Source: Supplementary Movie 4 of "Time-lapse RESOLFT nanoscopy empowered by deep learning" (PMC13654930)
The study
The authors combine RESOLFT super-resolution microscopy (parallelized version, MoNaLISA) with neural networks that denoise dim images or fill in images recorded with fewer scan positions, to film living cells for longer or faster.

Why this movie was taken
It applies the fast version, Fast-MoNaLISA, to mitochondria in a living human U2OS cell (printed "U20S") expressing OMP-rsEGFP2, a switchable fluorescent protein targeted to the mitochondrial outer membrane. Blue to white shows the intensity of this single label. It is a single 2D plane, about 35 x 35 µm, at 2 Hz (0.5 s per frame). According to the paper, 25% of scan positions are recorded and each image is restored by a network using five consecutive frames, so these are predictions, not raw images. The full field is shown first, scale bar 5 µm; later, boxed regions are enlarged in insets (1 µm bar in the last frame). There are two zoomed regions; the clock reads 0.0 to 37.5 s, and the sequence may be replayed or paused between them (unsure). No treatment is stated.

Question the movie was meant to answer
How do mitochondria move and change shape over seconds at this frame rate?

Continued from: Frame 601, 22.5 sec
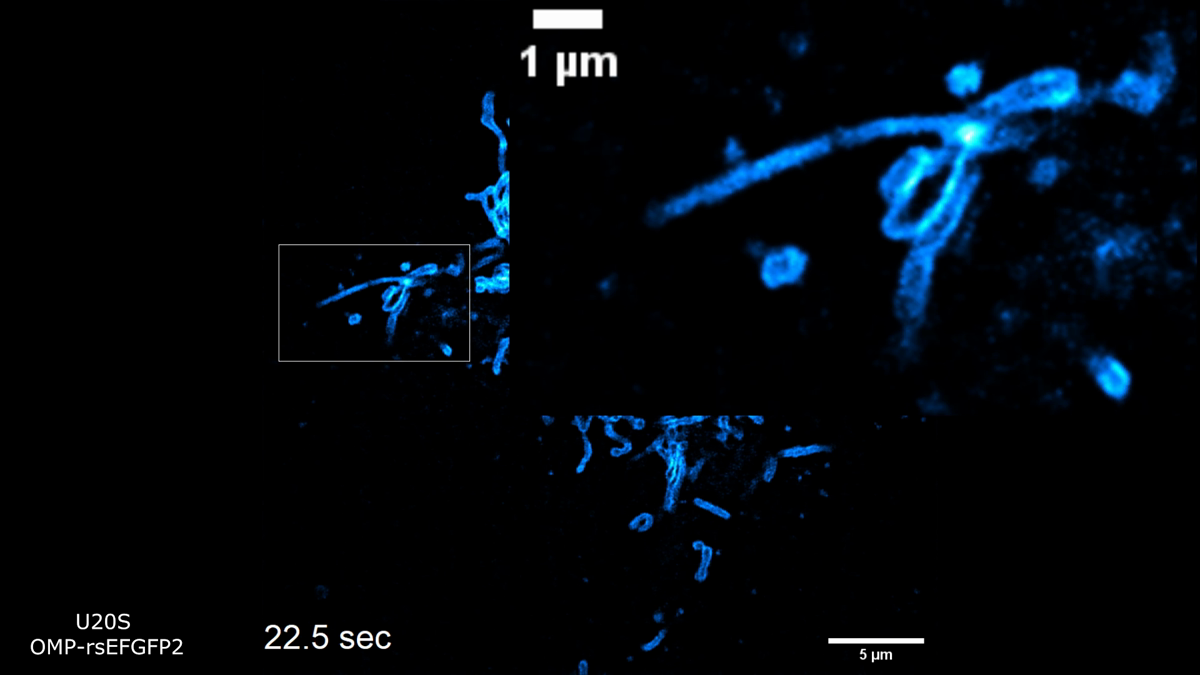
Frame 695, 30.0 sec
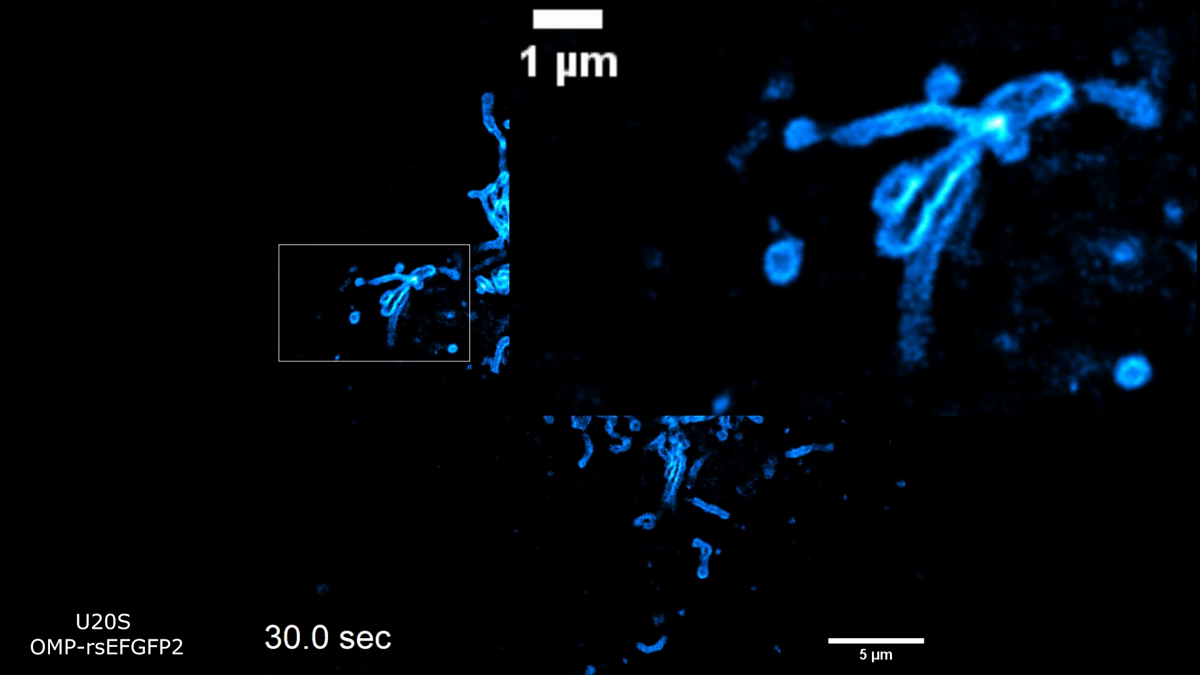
The extended mitochondrion loses its outward pull and snaps back toward the crossing. Its tip reaches about 5.5 µm at 24.5 s, and at 25.0 s a faint thread links it to the second punctum it had been approaching; by 25.5 s the punctum stands alone and the tip has withdrawn more than 1 µm in half a second. Stretched membrane probably recoiled when that contact, the tip's motor, or both let go. By 26.5 s the tubule has lost about 2 µm and its tip is bent, as if slack, and the outer segment rounds into a bulb by 28.0 s. Its neck, almost where the tubule was slightly narrowed at 22.5–24.5 s, nearly vanishes at 28.5 s but is a faint link at 30.0 s: perhaps a Drp1 constriction that almost cut, or cut and rejoined. In COS-7 cells most pulled-out tubules retract and about a fifth divide (PMC10998583). The side punctum stayed put as the tubule left, so it was not firmly docked, as I had suggested.

The small round mitochondrion indicated by the arrow is separate at 26.5 s but touches the tubule by 27.5 s and again at 30.0 s, which could be tethering, early fusion or overlap. The ring left by the earlier fission draws out a tail of about 0.5 µm at 28.0–29.0 s; at 29.5 s a small punctum lies just beyond the rounded ring, perhaps a budded vesicle or a neighbour that had touched it. A small lobe also swells on the crossing's inner side from about 27 s, possibly returning membrane.

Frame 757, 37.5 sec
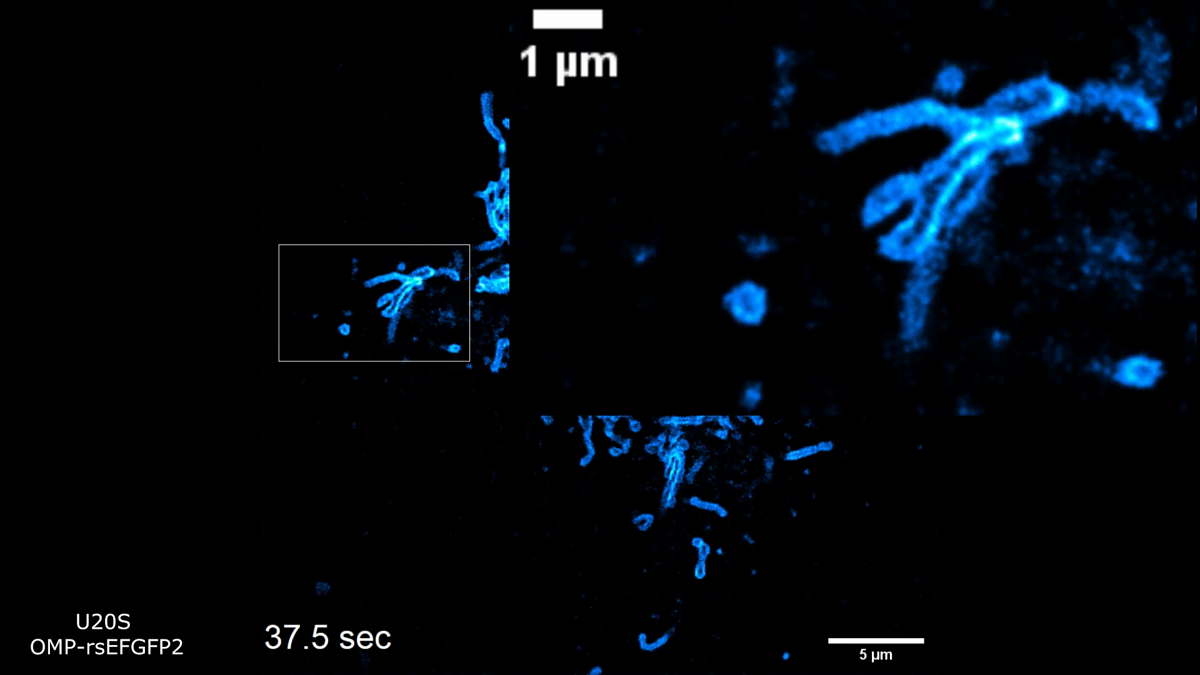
The extended mitochondrion has probably taken its terminal bulb back in, so the neck I thought might be a fission site did not lead to a lasting division. The bulb stays distinct, on a faint link, until about 34.5 s, dimming from about 33 s. At 35.0–36.0 s the link fills in, and the tubule ends bluntly close to where the bulb had been. Slack membrane flowing back through an unsealed neck would explain this, as would abandoned Drp1 constriction. A bulb that detached and left the plane, or rapidly re-fused, cannot be excluded.

The small round mitochondrion touches the tubule until about 35.5 s, is clear of it by 36.5 s and then lies across a narrow gap, which favors reversible tethering or chance contact over fusion. The folded parent also loosens, opening a cleft between its end and the neighboring lobe.

The ring from the earlier likely fission drifts roughly 0.8 µm farther outward, independently of its former parent. That separation is the strongest case for division here, whereas most contacts and constrictions reversed within seconds.

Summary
Mitochondria in this U2OS cell behave as flexible tubes, probably pulled by motors along microtubules and briefly tethered to neighbours, while fusion and fission machinery may act at contacts and necks. OMP-rsEGFP2 shows only their outer membranes. The cell holds a mixture of long tubules, short rods and rings at 0.0 s, with no wholesale network change by 10.5 s.

In the upper cluster, tubules bend, touch and put out small protrusions within seconds; one pointed protrusion is seen only at 3.5 s. An end-to-side junction, formed from about 5.0 s, releases by 9.0 s; the freed tip touches another mitochondrion at 9.5–10.0 s and leaves by 10.5 s.

In the peripheral group, a terminal lobe becomes a separate ring between 14.0 and 15.0 s while its parent withdraws, probably by fission. Another tubule extends to about 5.5 µm by 24.5 s, meets a small punctum by a faint thread at 25.0 s, snaps back by 25.5 s, and forms a terminal bulb by 28.0 s. The bulb's neck almost vanishes at 28.5 s, yet the tubule is a single blunt-ended piece by 36.0 s, while the ring drifts farther outward by 37.5 s.

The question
The movie answers this partly. It shows clearly that mitochondria extend, retract, bend and change contacts within seconds: outward growth reaches roughly 0.5–1 µm/s (13.0–18.0 s), and retraction is faster, more than 1 µm in the half second after 25.0 s. Contacts are often reversible, lasting about 4 s at one junction (5.0–9.0 s) and about 8 s for a round mitochondrion (27.5–35.5 s). One probable division is supported by a lobe joined until 14.0 s, separate at 15.0 s and independently displaced at 37.5 s.

Fusion is not established, because overlapping outer membranes resemble joined ones and no matrix marker shows mixing. Motors and Drp1 are inferred. One plane and five-frame restoration leave exact moments and the smallest, single-step shapes uncertain.

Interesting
First, the probable division releases a small end piece. In other mammalian cells, fission near a tip is linked to removal of damaged mitochondria (cited in PMC13486221). I am fairly confident of division but not of fate; Drp1, membrane-potential and lysosome markers, followed for longer, would test both.

Second, the tubule extends, snaps back and loses its bulb without lasting division. KIF5B draws out and retracts such tubules in other cells (PMC7478960), and most of those followed in COS-7 cells retract while about a fifth divide (PMC10998583). Here extension and recoil are clear, but whether release from the punctum or from a motor triggered it is not, nor whether the neck briefly severed at 28.5 s. Labelling microtubules, ER and Drp1, with KIF5B depletion and fast volumetric imaging, would separate these and show loss out of plane.

Third, outside both enlarged regions, a short C-shaped mitochondrion closes into a ring-like form at 10.5 s but shows a gap again at 13.5 s and at 35.0–36.0 s. Its ends therefore probably touch reversibly rather than fuse into a stable ring, another case of passing contact; confidence is moderate, because the gap is close to the resolution of the full view. Enlarged volumetric imaging with matrix photoactivation would test closure.

